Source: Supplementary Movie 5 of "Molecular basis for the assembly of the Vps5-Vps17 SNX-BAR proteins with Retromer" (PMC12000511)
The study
The authors use structural, biochemical, membrane reconstitution and yeast experiments to ask how Retromer associates with Vps5-Vps17. This movie is cell-free: purified Saccharomyces cerevisiae proteins are added to supported membrane tubes on glass, containing 5% PI(3)P.

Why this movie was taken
It belongs to a pair comparing a cyclic peptide that binds Vps29 (RT-D3) with a scrambled control. The supplementary description says this one has scrambled RT-D3 (300 µM); the main text cites the pair in the opposite order, so the peptide is not fully certain. Proteins are 25 nM scSNX-BAR-GFP (Vps5-Vps17) and 50 nM scRetromer-mRuby. Four side-by-side strips appear to show the same tube: green, SNX-BAR-GFP; red, Retromer-mRuby; cyan, the lipid tracer Cy5.5-PE, marking the membrane; last, apparently a green/red overlay. Confocal, one frame per 10 s, printed clock 0 to 600 s. Scale bar 2 µm.

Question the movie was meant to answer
How do the SNX-BAR, Retromer and lipid signals along the tube behave over time with this peptide present?

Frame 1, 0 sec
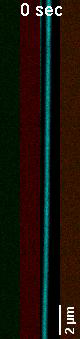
This is a reconstituted piece of the yeast endosomal recycling machinery: a membrane tube carrying PI(3)P, offered purified Vps5-Vps17 and Retromer. In yeast, Vps5-Vps17 recognises PI(3)P through its PX domains and curved membrane through its BAR domains, while Retromer (Vps26-Vps35-Vps29) assembles over it into a coat that shapes cargo-carrying tubules leaving the endosome for the Golgi. In related reconstitutions, such coats nucleate at discrete sites, spread, and squeeze the tube, so the lipid tracer dims where the coat grows because less membrane lies in each stretch. The experiment asks whether a peptide alters this. RT-D3 occupies a surface on Vps29 that may help Retromer engage Vps5-Vps17; a scrambled version should leave that contact free, though which peptide is present here is not certain.

At 0 s the tube is still bare to within detection. Cy5.5-PE runs continuously and nearly evenly along its length, so the membrane is intact, with no locally constricted segment. Neither SNX-BAR-GFP nor Retromer-mRuby is enriched along the tube; both show only a diffuse, low signal, which could be unbound protein or detector background. Coat assembly would therefore first appear as local protein signal rising above this baseline, and constriction as a matching loss of lipid signal.

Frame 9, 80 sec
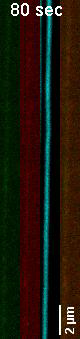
Vps5-Vps17 and Retromer have both begun to land on the membrane. Up to about 50 to 60 s the tube stays nearly bare, but by 70 to 80 s SNX-BAR-GFP shows a faint, slightly patchy line along the tube's path. The signal is spread along much of the length instead of concentrated at one spot, which suggests dimers are binding PI(3)P at many places, probably through their PX domains, at a density still too low for a continuous coat. The lag may partly reflect protein diffusing in and partly slow build-up to a detectable density; the movie cannot separate these.

Retromer-mRuby is harder to see against its higher background, but averaged along the tube it rises above that background in the same 70 to 80 s as SNX-BAR. Retromer is therefore probably recruited almost as soon as Vps5-Vps17 binds, and 10 s frames do not resolve which comes first. Cy5.5-PE remains continuous, with no lasting dim segment, so this sparse protein layer has not measurably constricted the tube.

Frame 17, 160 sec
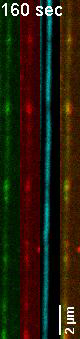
Vps5-Vps17 and Retromer are now nucleating coats together at discrete sites. Between 80 and 120 s both proteins build up in parallel as a faint line along the tube. Between 130 and 150 s both rise sharply in a few foci, two of the strongest lying roughly 5 µm apart. A slow loading phase followed by local growth suggests cooperative assembly: once enough neighbouring dimers meet, lateral SNX-BAR contacts and Retromer probably stabilise further binding. In other reconstitutions SNX-BARs form a lattice on their own at high concentration, and Retromer adds bonds and driving force to it (PMC13043683). Which protein starts a focus is not resolved at 10 s per frame.

Cy5.5-PE dims as these foci grow, from about 140 s at the two strong sites and at 150 s at a weaker one, and by 160 s it has lost roughly a third of its signal at the deepest dip. Lipid signal along such tubes scales with their radius (PMC13043683), so the membrane there is probably being squeezed, still without a break. Elsewhere the sparse protein layer leaves lipid signal largely unchanged, so constriction tracks local coat density. Retromer clearly joins SNX-BAR with this peptide present, as expected for a scrambled control, though this alone does not identify the peptide.

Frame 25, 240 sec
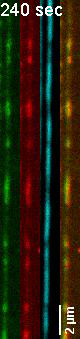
The coat is now growing in two ways: new sites keep nucleating, and an established site is spreading along the tube. The focus nearer the tube's middle lengthens from about 1.1 to 1.7 µm, with Vps5-Vps17 and Retromer extending together, as expected if dimers and Retromer add at the coat's edges. New foci containing both proteins appear from about 170 to 200 s, including one about 1 µm from an older site and one between the two strongest foci. The one in between is dimmer in both proteins, but its Retromer is in about the same proportion to SNX-BAR as in the longest coat, so it looks like a younger coat and not one short of Retromer. The foci hold their positions, so these are probably anchored assemblies rather than mobile clusters.

Cy5.5-PE dims under the stronger foci and, by 230 to 240 s, along the closely spaced pair. Between coats it brightens above its earlier level, while the total along the tube changes little, so lipid squeezed out from under the coats is probably collecting in the uncoated stretches. The tube therefore alternates between probably constricted and wide segments, still continuous. The sparse protein layer on the wide segments thickens little, consistent with cooperative growth favouring existing coats.

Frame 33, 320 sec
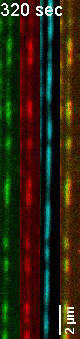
The coat is now growing mainly by filling in and maturing at existing sites. The closely spaced pair is becoming one coat, but its two proteins do not fill the gap equally: Retromer between the foci climbs to about three quarters of its level at the foci, while Vps5-Vps17 there stays a little over half and still shows two peaks at 320 s. Cy5.5-PE is dim along the whole 1.7 µm, slightly less so in the middle, where the SNX-BAR lattice is thinnest. Retromer may be bridging the two coats before the dimers beneath reach full density. The foci kept their positions, so subunits probably added between them rather than whole assemblies sliding together.

The focus between the two strongest sites gains SNX-BAR and some Retromer, and its lipid signal now dips clearly, again tying constriction to local coat density. Coats near the opposite edge of the imaged stretch also strengthen, leaving short lipid-rich bulges between narrowed stretches. The longest coat grows brighter but barely extends. Nucleation has not quite stopped: beyond the closely spaced pair, a faint spot with both proteins appears from about 300 s, with a slight fall in lipid. Growth therefore varies between sites; local protein supply, membrane tension or surface attachment could limit it, but the movie cannot distinguish these.

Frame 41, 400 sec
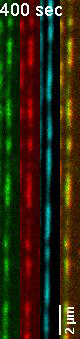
Coat assembly is slowing, although neither nucleation nor growth has stopped. In the merged coat, Vps5-Vps17 now fills the gap where Retromer was already strong: between about 340 and 370 s SNX-BAR there rises to roughly three quarters of its level at the old foci, and Cy5.5-PE in the gap falls toward the level of its flanks. This supports a continuous lattice forming between two coats that stay in place. Beyond it, the faint late spot becomes a compact focus with Retromer by about 350 s and persists. Cy5.5-PE dips there too, pinching off a lipid-rich bulge between it and the merged coat. A site maturing this late suggests that some free protein and accessible PI(3)P remain, and that nucleation is still the rare step.

Established coats lengthen slowly. The longest coat and the second early strong one each gain about 0.2 to 0.3 µm, the longest reaching about 2 µm with its narrowed segment lengthening to match. The two small foci farther along stay separate, with lipid-rich membrane between them. Probably bulges resist further squeezing as displaced lipid accumulates, or free protein is becoming limiting. Retromer stays with SNX-BAR throughout, with no sign of coat disassembly or tube scission.

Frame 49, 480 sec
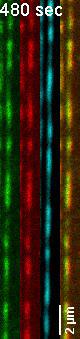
The coats are now growing only slowly at a few edges, with no convincing new foci. The merged coat appears to extend by roughly 0.2 µm toward the tube's middle, with Vps5-Vps17 and Retromer advancing together. The edge of the neighbouring lipid-rich bulge retreats slightly with it, so the bulge is shortened as the narrowed segment lengthens. The farther coat of the small pair also extends by a similar amount, away from its partner. These steps are close to the resolution limit, but they fit subunits still adding at coat edges and pushing lipid ahead of them.

The longest coat, the isolated focus between the early sites and the small pair keep their positions and separation. SNX-BAR averaged along the tube rises by only a few per cent and Retromer hardly changes, too little to separate from flicker at single coats. Retromer remains with SNX-BAR, and Cy5.5-PE stays dim but continuous under the coats. The assembly is therefore stable and the membrane intact. A steady signal could in principle hide exchange, but in other reconstitutions SNX-BAR-Retromer coats did not swap SNX-BARs with solution or take up new ones (PMC13043683), which fits growth at edges only. Limited free protein or resistance from the crowded bulges probably slows further spread.

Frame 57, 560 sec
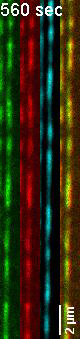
The coat has nearly stopped spreading, but Vps5-Vps17 has not fully plateaued. Both proteins stay together at the same sites, with no convincing new focus and no loss of an old one, and the merged coat and the longest coat keep their extents to within about 0.1 µm. SNX-BAR-GFP averaged along the tube still rises by roughly a tenth, with a similar or slightly smaller rise in Retromer, while Cy5.5-PE does not rise with them. Some of this gain is on the wide stretches between coats, where the thin protein layer thickens without any fall in lipid. Free protein is therefore probably still binding, and accessible membrane is not saturated.

The clearest edge growth is in the small pair of foci: one coat lengthens by about 0.2 µm on the side away from its partner. In the gap between the two, SNX-BAR creeps up slightly, but the short lipid bulge there only flickers, so the coats are not fusing.

The lipid-rich bulge between the longest coat and its isolated neighbour persists with little net change. Persistent bulges between narrowed, unbroken segments suggest a long-lived pattern in which spread of the dense coat, more than protein binding, is limiting, perhaps because the bulges resist squeezing. Scission is not seen.

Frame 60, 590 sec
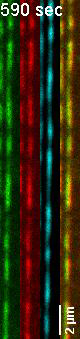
The dense coats have settled into a nearly fixed state: over these last 30 s, Vps5-Vps17 and Retromer keep the same sites and extents, and no focus appears, merges or is lost. The edge between the merged coat and its neighbouring lipid-rich bulge shifts no more than frame-to-frame flicker.

In the small pair of foci, the bulge between the coats remains distinct in Cy5.5-PE and the SNX-BAR gap is still visible. A little protein lies across the gap, but it is too sparse to narrow the membrane measurably, so a thin protein layer and a constricting coat remain separate states on the same tube.

Over the whole movie, both proteins loaded sparsely along the tube, then nucleated coats together, and the membrane lost lipid signal, probably by constriction, wherever they grew dense. The alternating narrow and wide segments now persist without visible scission. Retromer's sustained presence fits a peptide that leaves its contact with Vps5-Vps17 usable, but one tube alone cannot show whether the peptide changes this.

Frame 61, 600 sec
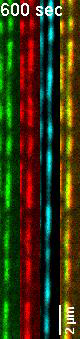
The coat stays in its fixed pattern in the final 10 s: Vps5-Vps17 and Retromer occupy the same sites with the same extents, and no focus appears, merges or is lost. Both proteins look about a quarter brighter, but Cy5.5-PE brightens by a similar amount, even in the lipid-rich bulges, so this is an imaging fluctuation and not a late burst of recruitment. Real coat growth should instead have raised protein while lowering lipid locally.

The short bulge within the small pair fails to brighten with the other bulges, so it looks relatively dimmer than 10 s ago. Membrane there may be fluctuating in width, but a single frame could equally be noise, and it does not show the two coats fusing.

The movie therefore ends with Retromer still alongside SNX-BAR on narrowed segments, separated by bulges and without visible scission. What stops the coats from spreading, whether protein supply, membrane resistance or surface attachment, remains unresolved.

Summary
Vps5-Vps17 binds PI(3)P and curved membrane, and Retromer joins it to form a coat that, in cells, shapes recycling tubules. Here the tube began bare, with even Cy5.5-PE (0 s). SNX-BAR-GFP loaded as a faint, patchy line by 70 to 80 s, and Retromer-mRuby rose with it within the time resolution. Between 130 and 150 s both proteins rose sharply at separate foci, which suggests cooperative nucleation. Lipid signal fell where the coat became dense, probably because the tube narrowed, and rose between coats. Until about 240 s, new sites appeared and one coat spread from about 1.1 to 1.7 µm, reaching 2 µm by 400 s. Two close foci joined: Retromer was strong in the gap by 310 to 320 s, and SNX-BAR filled it by about 370 s. Another site appeared faintly at 300 s and matured by about 350 s. Spreading then slowed, leaving a nearly fixed pattern from about 480 to 600 s, although SNX-BAR signal kept creeping up until about 560 s. Retromer stayed with SNX-BAR, and no scission or disassembly was visible.

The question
For this tube the movie answers clearly. SNX-BAR and Retromer signals rise from background, concentrate at the same sites and lengthen there, while lipid signal falls beneath them and rises between them. Compare 0 s (bare), 160 s (first foci and lipid dips), 400 s (alternating pattern) and 560 to 590 s (little change). Constriction is inferred from lipid loss, since tube width is below resolution; lipid signal scales with tube radius in this assay (PMC13043683).

The peptide's effect is supported by the paired movie, labelled as inhibitory RT-D3. There SNX-BAR builds a fairly even line over 600 s, Retromer stays weak, no strong foci form, and Cy5.5-PE remains continuous without dips. The authors state that the labels of the two movies had been swapped and were corrected, so this one is most likely the scrambled control. The contrast fits RT-D3 blocking Retromer recruitment and coat formation, but it rests on one tube each, at display settings that may differ; more tubes are needed for rates.

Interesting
First, dense coats stop spreading while much membrane stays uncovered, even though a thin layer of SNX-BAR keeps accumulating on the uncoated stretches. Free protein is therefore probably not exhausted, and bulges of displaced lipid may resist further squeezing. I am confident that spreading slows, less so of the cause. Adding fresh protein late or changing membrane tension would help separate these explanations. In other work, SNX-BAR-Retromer coats did not exchange SNX-BARs with solution (PMC13043683), so growth is probably confined to edges and new sites.

Second, in the merging pair Retromer reaches near-continuous density in the gap some 30 to 60 s before SNX-BAR does. Retromer may bridge neighbouring coats and help draw in dimers. Confidence is moderate to low, because this is one gap near the resolution limit. Calibrated imaging of many merging pairs would test it.

Third, coats hold their positions, and neighbours fuse by filling the gap without sliding together. They may be anchored, either by the glass or by their own rigidity. I am fairly confident of the fixed positions, less so of the cause. Freely suspended tubes pulled from vesicles would show whether coats move without a surface.

